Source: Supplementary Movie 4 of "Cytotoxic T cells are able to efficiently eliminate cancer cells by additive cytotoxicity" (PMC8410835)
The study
The authors co-culture activated mouse OT1 cytotoxic T lymphocytes (CTL), which recognise an ovalbumin (OVA) peptide, with tumor cells presenting that peptide in 3D collagen. They use live reporters in the tumor cells to ask what individual CTL contacts do to them.

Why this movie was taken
It follows DNA damage in the target cells. B16F10/OVA mouse melanoma cells stably express 53BP1trunc-Apple, a nuclear reporter that gathers into bright foci where DNA repair complexes form. It is shown in Fire LUT (dark blue/purple low, yellow/white high). The CTL are wild type and unlabeled, visible only in transmitted light; one is circled and labeled at the start. Left panel: transmitted light with reporter overlaid; right panel: reporter alone. Confocal time-lapse; frames for this reporter were taken every 5–10 min. The file has two parts showing different fields (stated as 60 x 60 and 80 x 80 µm). Clock in hours:min; scale bar 20 µm.

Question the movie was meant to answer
Does the distribution of the 53BP1 reporter in tumor cell nuclei change around CTL contact, and what happens to those cells over time?

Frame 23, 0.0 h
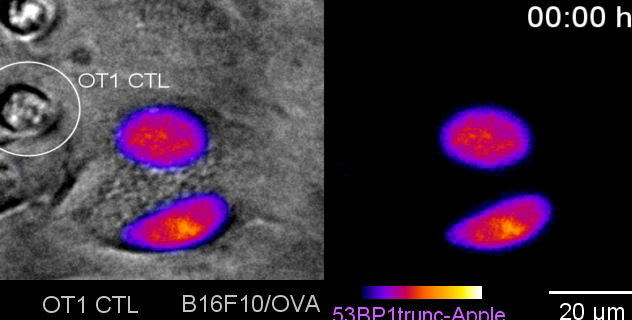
Two melanoma nuclei are at a pre-attack baseline, with 53BP1trunc-Apple spread through the nucleoplasm and no sharp foci. The oval nucleus is nearly even and finely mottled. The elongated one has a broad, brighter patch, which could be a thicker region of nucleus or mild pre-existing damage, since cycling tumor cells often carry a few spontaneous 53BP1 bodies. The nuclei flank a shared-looking stretch of granular cytoplasm, so they could belong to two adjacent cells or to one binucleate cell; the nuclear reporter cannot tell us which.

The circled OT1 CTL, small and rounded, sits within about a cell diameter of the oval nucleus, and a second round cell, probably another CTL, lies nearby. Because the tumor cell's edge is hard to trace, membrane contact may already exist or be about to form.

From other work, a CTL whose receptor recognises OVA peptide on MHC class I forms a synapse and releases perforin and granzymes. Perforin pores admit calcium and granzymes, which can activate caspases and nucleases that break DNA. 53BP1 binds modified chromatin flanking double-strand breaks, so the reporter would condense from this diffuse pool into foci and disperse upon repair. The experiment asks whether contact triggers that shift, and whether the cell then recovers or dies.

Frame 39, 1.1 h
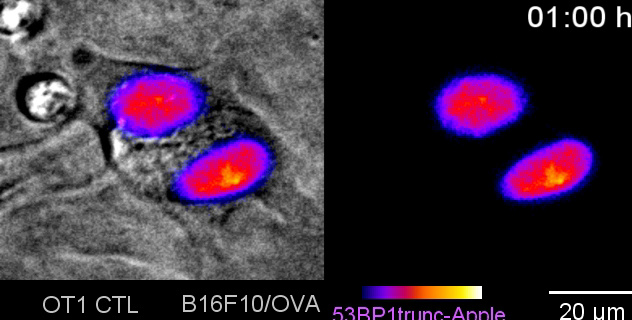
The CTL has closed in on the melanoma cell, but the target's nuclei show no DNA-damage response yet. By 00:40 on the movie clock the T cell is slightly elongated and nearer the oval nucleus. At 01:00 it is round again and lies beside the tumor cell's margin, so it is probably touching or probing it, although transmitted light cannot show whether a synapse has formed.

In both nuclei, 53BP1trunc-Apple stays spread through the nucleoplasm without sharp foci; the faint speckling in the oval nucleus is within frame-to-frame noise. The elongated nucleus carries its broad bright patch with it as it moves, which favors a stable, pre-existing feature over damage caused by this CTL.

Both nuclei shift together with the granular cytoplasm, and a clearer outline now seems to enclose them. This leans toward one binucleate cell, though two tightly joined cells remain possible. The elongated nucleus becomes less tapered, probably as the cell changes shape while moving through the collagen.

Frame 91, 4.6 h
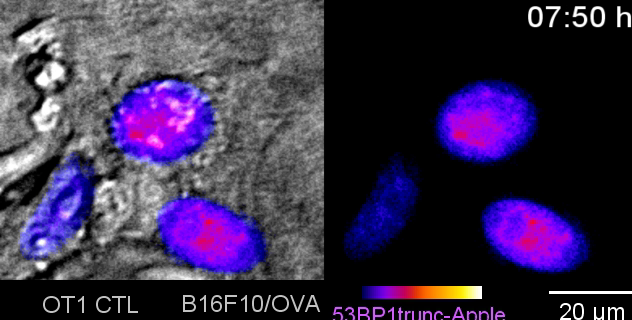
The oval melanoma nucleus now makes two small DNA-damage foci, one after the other, and both disperse. A round CTL-like cell stays on its flank until about 03:00, one borders the nuclear margin at 03:20–03:40, and others lie beside the cell at 05:00–05:20. 53BP1trunc-Apple then condenses near the nuclear edge by 05:20, is sharpest at the arrowhead at 05:40 and has weakened by 06:10. A second focus, deeper inside, is sharp at 06:30–06:50 and gone by 07:30.

Foci beginning within two hours of such close contact fit sublethal granzyme delivery; in other work, sublethal activation of the caspase-activated nuclease damages DNA without death (PMC11329656). No hit is visible, however, so spontaneous foci remain possible. The elongated nucleus has a small bright spot within its older patch from 05:00 to 06:10, which is harder to call new damage.

Both nuclei stay smooth and unfragmented, so there is no sign of apoptosis. They have moved apart, weakening my lean toward one binucleate cell. A dim, elongated reporter-positive nucleus beside them is probably another melanoma cell entering the field.

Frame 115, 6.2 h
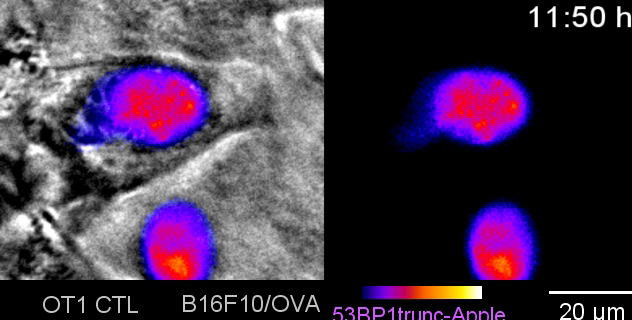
The oval melanoma nucleus has survived its earlier foci by about five hours on the movie clock and shows no apoptosis, but it is not free of damage signs. It stays smooth-edged, without shrinking or fragmenting, which fits repaired or minor lesions. A small 53BP1trunc-Apple spot near its far edge is faint at 08:30, hard to separate from mottling in between, and sharper from 11:10 to 11:50, when a second spot lies near the lower margin. These could be new or recurring repair foci, but they are weak, and no CTL contact can be clearly tied to them.

The lower nucleus rotates, and its old patch brightens by 11:10. The oval nucleus is also brighter by 11:50, so focus, nuclear thickness or reporter level could contribute more than damage.

By 11:50 a distinct cell border separates these two nuclei, so they belong to two cells, correcting my binucleate suggestion. The dim nucleus bends and partly overlaps the oval one, probably as a low-expressing neighbour squeezes past.

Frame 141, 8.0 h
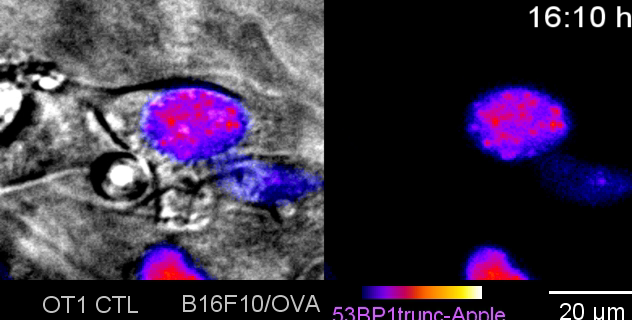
The oval melanoma nucleus now accumulates repair-like foci while CTL-like cells sit beside it, and it still survives. The 53BP1trunc-Apple spot near its far edge stays in about the same place, blurring into a broader patch around 14:10. Other spots join it, rising from about three at 12:50–13:30 to eight or more from 14:50, while the diffuse signal between them falls. This could be several lesions recruiting repair complexes, although the spots are faint and chromatin texture or focus could contribute.

A round, granular cell, probably a CTL, presses against the oval cell's flank at 12:50–13:10, with another just below it, and round cells remain there from 14:30. Close contact therefore precedes the rise in foci, although the first spot is older and no hit is visible. The smooth, unshrunken nucleus shows no apoptosis.

The dim nucleus slides past and separates by 14:50, supporting a migrating neighbour. It carries its own faint spot from 14:10. A refractile round cell, probably a CTL, reaches it at 15:30 and overlies it at 15:50, so it may be a target too.

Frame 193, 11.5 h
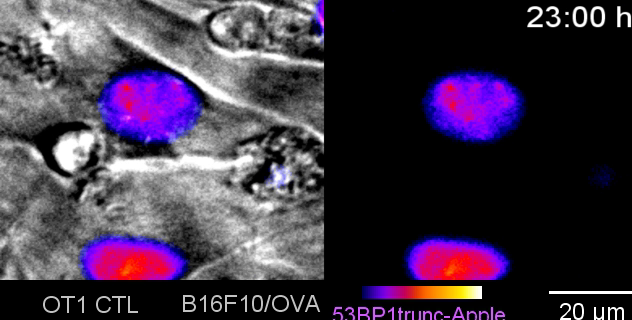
The oval melanoma nucleus passes its peak of repair-like foci and begins a slow recovery, with a CTL still beside it. At 16:50, arrowheads mark several 53BP1trunc-Apple foci along its far rim while the circled CTL becomes dumbbell-shaped; it is round again by 17:00, so this was probably brief stretching or two CTL touching. The foci predate that moment, so it cannot have started them. About fifteen spots stand out at 16:50–17:00, roughly four to eight from 19:40 to 21:40, and about four at 23:00, after a blur around 19:00 that is probably focus. Gradual loss over six hours fits repair, though dimming may hide weak foci. The nucleus stays smooth and full-sized.

A neighbour fares worse. The dim nucleus lies flattened at the field's edge at 17:40; by 18:00–18:20 a rounded cell with compact, brighter reporter occupies that place, tethered by a retracting margin. It becomes granular by about 21:00 and keeps only a signal remnant at 23:00. This looks like apoptosis, and the shared position and timing make it probably the dim-nucleus cell. The CTL-like body seen over it two hours earlier makes a CTL kill plausible, but not shown.

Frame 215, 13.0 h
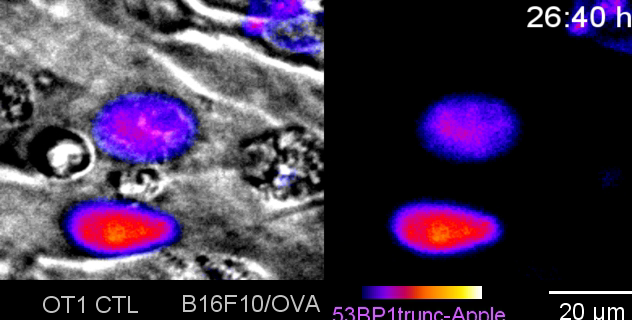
The oval melanoma nucleus clears its last repair foci even though a rounded cell, probably a CTL, stays pressed against its side. A few 53BP1trunc-Apple spots are still visible at 24:20, blur by 25:00, and the reporter is diffuse from 25:40 to 26:40. This fits slow repair of the last lesions, about nine hours after the peak, though dimming could hide weak foci. The nucleus remains full-sized and smooth, so this prolonged proximity produces neither visible new foci nor apoptosis; the T cell may not be delivering effective hits.

The lower nucleus shows a small, sharp spot near one end at 24:20 that softens by 25:00, possibly a brief repair focus. It then broadens and dims before becoming tapered and brighter at 26:40, more likely from shape or focus changes than damage.

The granular neighbour stays inert with its faint remnant, supporting death. A small granular body, perhaps debris or a dying CTL, moves between the two surviving cells.

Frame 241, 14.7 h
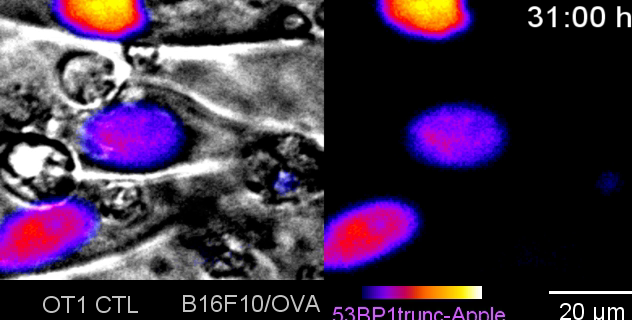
The oval melanoma cell stays alive about a day after its first focus, but its nucleus is not permanently quiet. Its diffuse 53BP1trunc-Apple becomes faintly speckled from about 27:40 to 29:20, with one or two weak spots standing out above the rest and little left at 30:20. By 31:00 the reporter is nearly even again. This could be a brief, low-level return of repair foci, but the spots are faint enough that focus, chromatin texture or the lower nucleus pressing against it could explain them. Round cells, probably CTL, lie on both flanks, yet none triggers sustained foci or nuclear shrinkage.

The lower cell keeps migrating: its nucleus swings up against the oval one by 28:20, then retreats. A bright spot at its leading tip weakens by 29:00 and is lost by 29:40, too brief to call damage confidently. The dark hollow it then shows is probably a nucleolus, which excludes the reporter.

A strongly expressing melanoma nucleus passes along the field's edge with a similar hollow and no clear foci. The granular neighbour remains immobile, consistent with a corpse.

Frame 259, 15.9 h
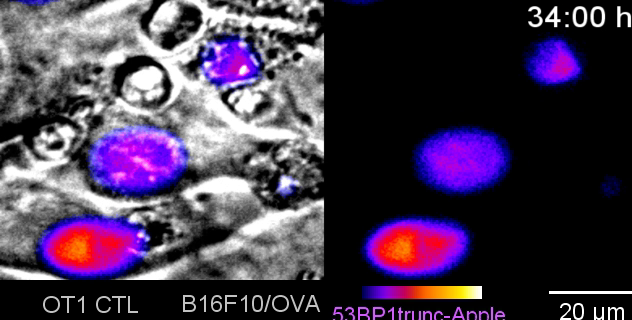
A strongly expressing melanoma cell dies beside the surviving oval one. By 31:40 it is rounded and bordered by bleb-like granules, with 53BP1trunc-Apple in a dense, notched mass rather than a smooth oval, which looks like late apoptosis with a condensed nucleus. Faint signal around that mass could be reporter leaking into the cytoplasm, or glare from a very bright nucleus. The mass holds for over an hour, then between 33:00 and 33:20 collapses to a compact remnant with less than a third of its area and about a quarter of its brightness, probably as membranes rupture and much of the reporter escapes. It is probably not the bright cell at the edge at 31:20, which still had a smooth nucleus about 40 µm away, so its earlier history was not seen. Round cells, probably CTL, lie nearby, so a CTL kill is plausible, though no lethal contact is visible.

The oval nucleus stays smooth, with no distinct foci, despite a round cell touching its cell's flank. The lower nucleus becomes shorter and brighter as it returns fully into view, more likely a shape or focus change than damage.

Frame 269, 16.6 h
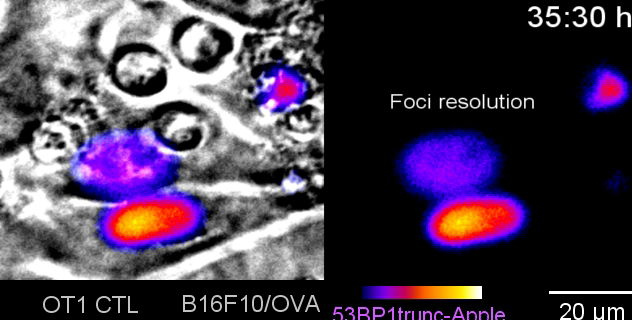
The oval melanoma cell ends this interval alive, with its DNA-damage response switched off. Its 53BP1trunc-Apple is diffuse throughout, and the movie's "Foci resolution" label at 35:30 agrees that the repair complexes have dispersed. This comes about 19 hours after the clustered foci, in a full-sized, smooth nucleus, so the cell probably repaired its lesions well enough to survive, though the reporter cannot show that repair was error-free. A round cell, probably a CTL, reaches its flank by 35:20 without new foci, but ten minutes is too short to judge a response.

The dying neighbour keeps a compact reporter remnant that brightens slightly by 35:30, so the condensed nucleus retains some reporter and may be compacting further.

The lower nucleus moves up against the oval one by 35:00. Its hollow at 34:20, probably a nucleolus, disappears as its broad patch brightens, more likely through rotation or focus than damage.

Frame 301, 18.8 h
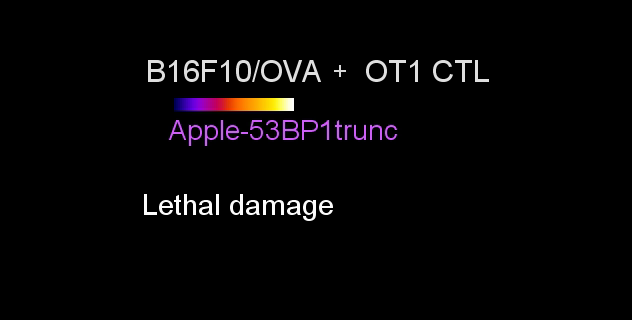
No cell is visible at this point: the first field has ended with the oval melanoma cell alive and its 53BP1trunc-Apple diffuse, and a title card, "Lethal damage", introduces the second field. The reporter's disappearance is therefore an edit and says nothing about repair or death, and the cells that follow should not be read as later stages of those already described.

The card implies a contrast with the oval cell, whose foci formed and cleared without death. Whether a target recovers or dies probably depends on how much perforin and granzyme it receives, how closely hits follow one another, and how fast it repairs. In other work, closely spaced sublethal CTL hits can add up to apoptosis. If that applies here, foci might persist or multiply before the nucleus condenses and fragments. A rapid kill might instead collapse the nucleus before clear foci form, as caspases can cleave repair proteins.

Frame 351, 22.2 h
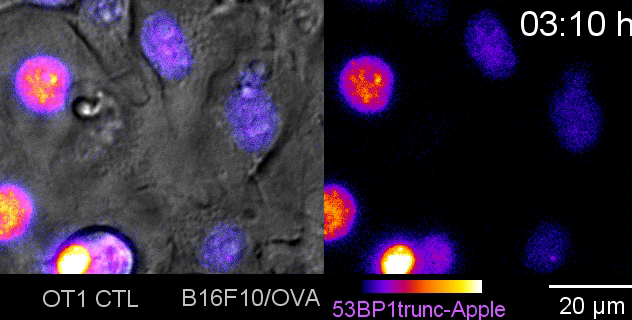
The second field opens with melanoma cells 1 and 2 still at baseline: 53BP1trunc-Apple is diffuse in both nuclei, without clear foci, through 03:10. The circled CTL starts near cell 2 but cannot be followed to a definite contact. A refractile, out-of-focus round body, probably a CTL, lies at cell 2's lower end at 02:10–02:30, and small granules lie over the end of its nucleus by 03:10, so brief probing is likely. That nucleus rounds from a lobed shape and then lengthens, more like deformation during movement than death.

Damage already varies among neighbours. The lower cell carries a focus from the start that weakens by 03:10, so the circled CTL did not cause it; spontaneous 53BP1 bodies also arise from replication stress (PMC5751214). The bright round nucleus beside a small, probable CTL is mottled from the start and a few bright spots stand out at 03:10, possibly foci; that companion turns shrunken and refractile, perhaps dying.

At the field's edge, an intensely bright mass moves in from outside from about 00:30 and by 03:10 lies with a dimmer, smooth nucleus inside one rounded outline. A second, very bright cell is more likely than reporter leaking from a dying one.

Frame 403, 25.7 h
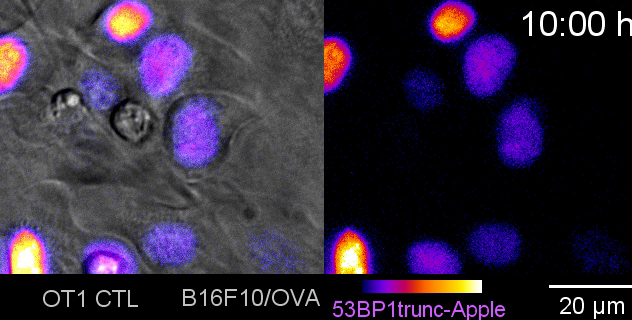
A CTL-like cell settles in the gap between melanoma cells 1 and 2, but neither target shows a clear DNA-damage response yet. Out-of-focus round bodies, probably passing CTL, lie over cell 2's flank at 05:50 and below it at 07:10. By 07:30 a granular cell touches or nearly touches cell 1's nuclear end and faces cell 2. At 08:20 it is blurred, probably out of the focal plane, and by 10:00 a round, sharp cell, probably the same one, sits between them. It may be the circled OT1 CTL, but the track from the starting circle is broken. 53BP1trunc-Apple stays diffuse in both nuclei. Contact may be only probing, or damage may lag behind it.

Cell 2 moves toward cell 1 and shows a more curved outline by 10:00, so it may be starting to round. Cell 1's nucleus narrows, then widens by 07:30, probably with migration.

The lower neighbour's focus is gone by 04:50, fitting repair or a focus shift. The dimmer bottom-edge nucleus stays smooth and distinct as the intense mass drifts out of view. The shrunken refractile companion barely moves, consistent with death.

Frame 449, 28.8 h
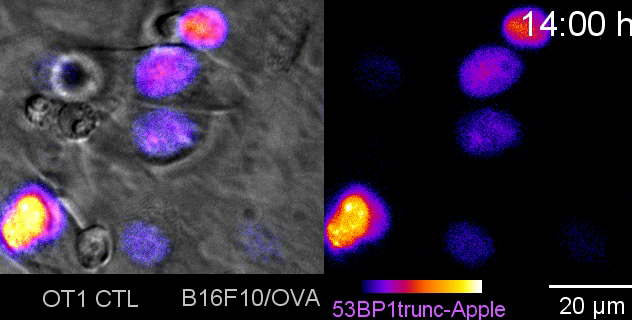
Melanoma cell 2 now mounts a visible DNA-damage response, after CTL have gathered on both its flanks. Faint 53BP1trunc-Apple spots come and go in its nucleus from about 10:20, while a round CTL-like cell lies close against its side. At 11:50 the two circled CTL are a round, granular one in that position and an elongated, probably migrating one opposite; at 12:10 a refractile body, probably the latter, reaches the junction of cells 1 and 2. By 12:50 arrowheads mark two small foci against a dimmer nucleoplasm. Foci starting about three hours after a CTL-like cell reached this gap fit breaks caused by sublethal granzyme delivery, but which CTL acted, if either, is unseen. At 14:00 the spots are broader but persist, and the nucleus is unshrunken, so cell 2 is damaged but not yet dying. Cell 1 stays diffuse despite lying right beside it, suggesting damage specific to cell 2.

The very bright neighbour holds several intense spots, possibly foci, as a dimmer nucleus slides against it. By 14:00 a round CTL-like cell with a thin tail lies nearby. An out-of-focus round cell passes over the dim nucleus near the granular CTL and hides it.

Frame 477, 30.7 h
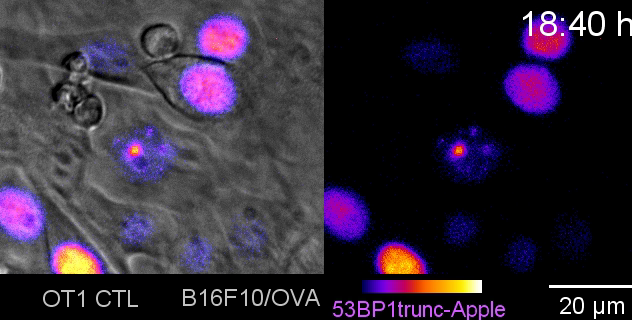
Melanoma cell 2's DNA-damage response escalates rather than resolving. Its spots are weak and variable until 15:40; by 16:00–16:20 53BP1trunc-Apple concentrates in one intense focus that persists through 18:40, with smaller spots from about 17:20. The nucleoplasm dims and the nuclear outline becomes irregular. Recruitment to a large or clustered lesion could explain this, although reporter loss, nuclear flattening or a blebbing envelope may contribute. Cell 2 is not yet condensed or fragmented. A CTL-like cluster stays near one flank, and at 16:00 another CTL-like body lies across the opposite end of cell 2, moving off by 16:20. It arrives as the focus intensifies, so a further hit is plausible but unseen. Cell 1 brightens yet stays diffuse despite a CTL-like cell at its margin.

The lower neighbour divides: its compact nucleus disappears at 16:20, and two small daughter nuclei stand apart by 16:40. Its earlier focus therefore did not prevent mitosis.

The dim nucleus near the cluster reappears intact once the out-of-focus cell leaves. The very bright nucleus separates from its neighbour and looks smoother by 18:40, though it is only partly in view.

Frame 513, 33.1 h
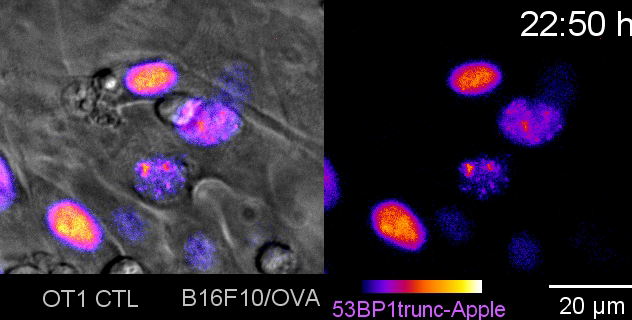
Melanoma cell 2 fails to clear its damage and may now be moving toward death. Its dominant 53BP1trunc-Apple focus persists to 22:50, more smaller spots appear by 19:50, and a second strong focus appears at 20:50, blurs at 21:50 and is sharp again at 22:50. Its nucleus becomes coarsely granular and modestly smaller. A dark, rounded border hugs it from about 21:30, probably as the cell contracts. Accumulating breaks could explain the spots, but early chromatin condensation could also clump the reporter. A CTL-like cell approaches its flank at 19:50, and a refractile body, probably another, overlies its margin at 21:10, just before the rounding; no hit is visible.

The adjacent nucleus, probably cell 1, gains an arrowheaded focus at 19:30 that soon weakens. By 22:50 it is patchy and notched where a probable CTL presses against it, suggesting deformation plus possible new damage. This weakens my view that damage was specific to cell 2.

The dim neighbour's nucleus slides past cell 1, while the bright upper nucleus flattens and moves away without foci. The CTL-like cluster becomes granular, perhaps dying.

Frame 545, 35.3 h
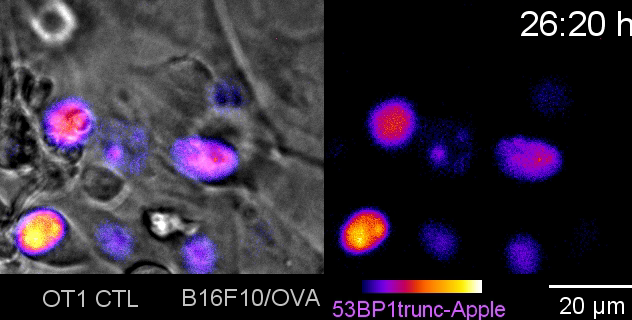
Melanoma cell 2 is still alive but has not cleared its damage. Its nucleus spreads to a wider disc by 23:40 instead of condensing, which weakens my suggestion that it was already contracting toward death. Its dominant 53BP1trunc-Apple focus persists, with many small spots, several near the nuclear rim, through 25:20. By 25:40 two compact foci stand in an almost empty nucleoplasm; both remain at 26:20, the second very faint. A refractile CTL-like body overlies the nucleus at 26:00. Fading foci together with an emptying diffuse pool is not what simple repair predicts, because repair should return reporter to the nucleoplasm. Reporter degradation, flattening, a focus shift or leakage are possible; in a companion movie of the same tumor cells, a nuclear reporter leaks into the cytoplasm after CTL contact, with or without apoptosis.

In probable cell 1, arrowheads mark small, weak foci at 22:50. A round CTL-like cell indents its nucleus through 24:20, then becomes irregular and pulls away by 25:40. The nucleus is a smoother oval by 26:20, so the notch was mechanical deformation. A small spot remains near one end, consistent with mild damage.

The bright upper nucleus rounds up against the granular cluster, without clear foci. The very bright lower neighbour carries several bright spots at 24:00–25:00, possibly foci.

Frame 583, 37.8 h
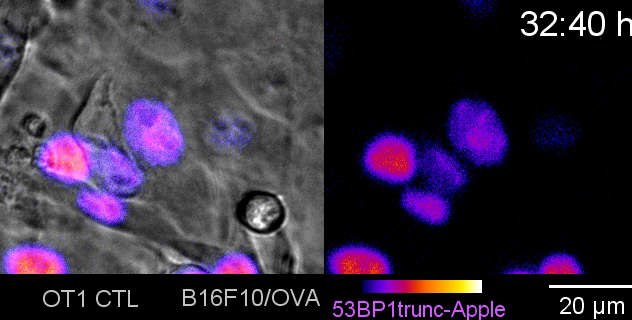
Melanoma cell 2 is still alive, and its repair-like foci now disperse after about 20 hours, following repeated CTL-like encounters. Two 53BP1trunc-Apple foci and several small spots persist in a nearly empty nucleoplasm through 30:20. Refractile CTL-like bodies lie over or against its nucleus at 30:00 and again at 30:40, though whether in contact or just above it cannot be resolved. By 31:20 the cell has drawn into a teardrop with a sharply outlined, smaller nucleus; diffuse reporter has risen, and by 32:40 no clear foci remain. The reporter's return argues against irreversible loss, but a temporary leak that reseals would also fit, as would nuclear flattening followed by rounding. Late repair is possible. Nuclear contraction would also concentrate the dim pool and mask foci, and failing repair signalling before death could dissolve them, so this is not proof of rescue.

Probable cell 1 carries several spots, clearest at 30:20, which fade as its nucleus enlarges beside cell 2, fitting mild, transient damage or flattening. Rounded CTL-like cells cluster beyond it at 31:40. The bright neighbour migrates against cell 2 without clear foci.

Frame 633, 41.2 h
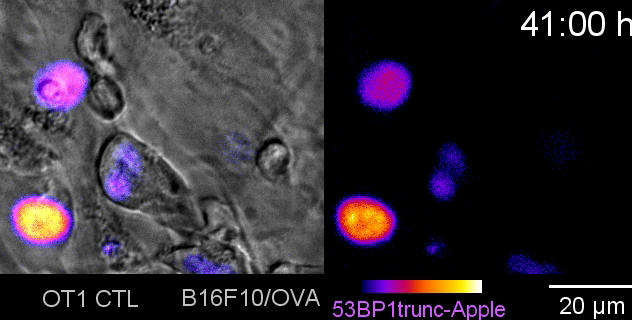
Melanoma cell 2 probably enters death instead of recovering. Weak 53BP1trunc-Apple spots reappear by 35:40 and speckle an ever dimmer nucleus through 38:20, so the earlier clearing was not lasting repair. At 40:20 the cell contracts into a dark spindle; at 40:40 a small round CTL-like cell lies against its narrow end, and by 41:00 its nucleus is split into two small, unequal lobes. This fits apoptotic fragmentation after prolonged unresolved damage, though a deeply constricted nucleus or abnormal division is possible. The contraction precedes that visible contact, so it cannot be the sole trigger.

A smaller neighbour dies faster; its track leads back to one of the two daughters born at 16:40. Its smooth, elongated nucleus, without clear foci, is unchanged at 36:40 and compact and very bright at 37:00 amid granular debris, as the cell retracts about 11 µm. Reporter surrounds the dense core by 38:20, probably leaking through a failing envelope, and only a remnant stays by 39:20. Apoptosis is likely, and visible foci need not precede it at this sampling.

The bright neighbour passes over probable cell 1 from 36:40 to 38:40, so their summed signal is not damage. After they part by 39:20, the larger, dimmer, elongated nucleus, probably cell 1, leaves the field by 40:40; the smaller, rounder, brighter one stays.

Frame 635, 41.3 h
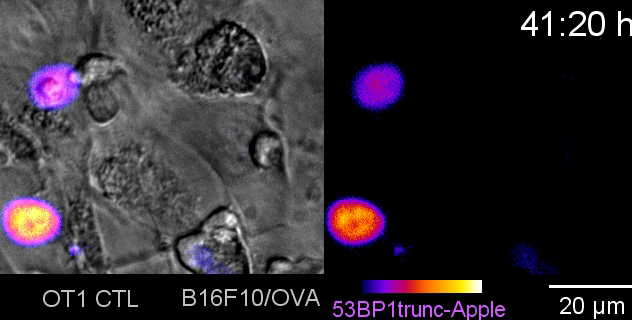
Melanoma cell 2 dies, and its end is abrupt after roughly 28 hours with mostly persistent foci. At 41:00 it still had a sharp border and a dim two-lobed nucleus. Twenty minutes later its sharp outline is gone, a flat granular remnant lies in its place, and its 53BP1trunc-Apple has vanished. Membrane rupture best explains losing border and reporter together, because soluble protein would escape; a focus shift is unlikely, since brighter nearby nuclei keep their signal. The lobed nucleus was therefore probably a dying one, not an abnormal division. Apoptosis ending in secondary necrosis fits, though primary lysis is possible. CTL-like cells were close by, but no final hit is visible, so cumulative damage remains an inference.

The two nuclei that remain, probably the bright neighbour that crossed cell 1 and the very bright lower one, stay smooth and full-sized without clear foci, even with CTL-like cells touching the former. The very dim nucleus, which has had a CTL-like cell beside it since about 38:00, loses its last trace of signal; with so little reporter, this does not establish death. A dim-nucleus cell below is more contracted and refractile, perhaps becoming stressed. A dark, granular, reporter-negative body appears nearby, possibly a displaced dying cell.

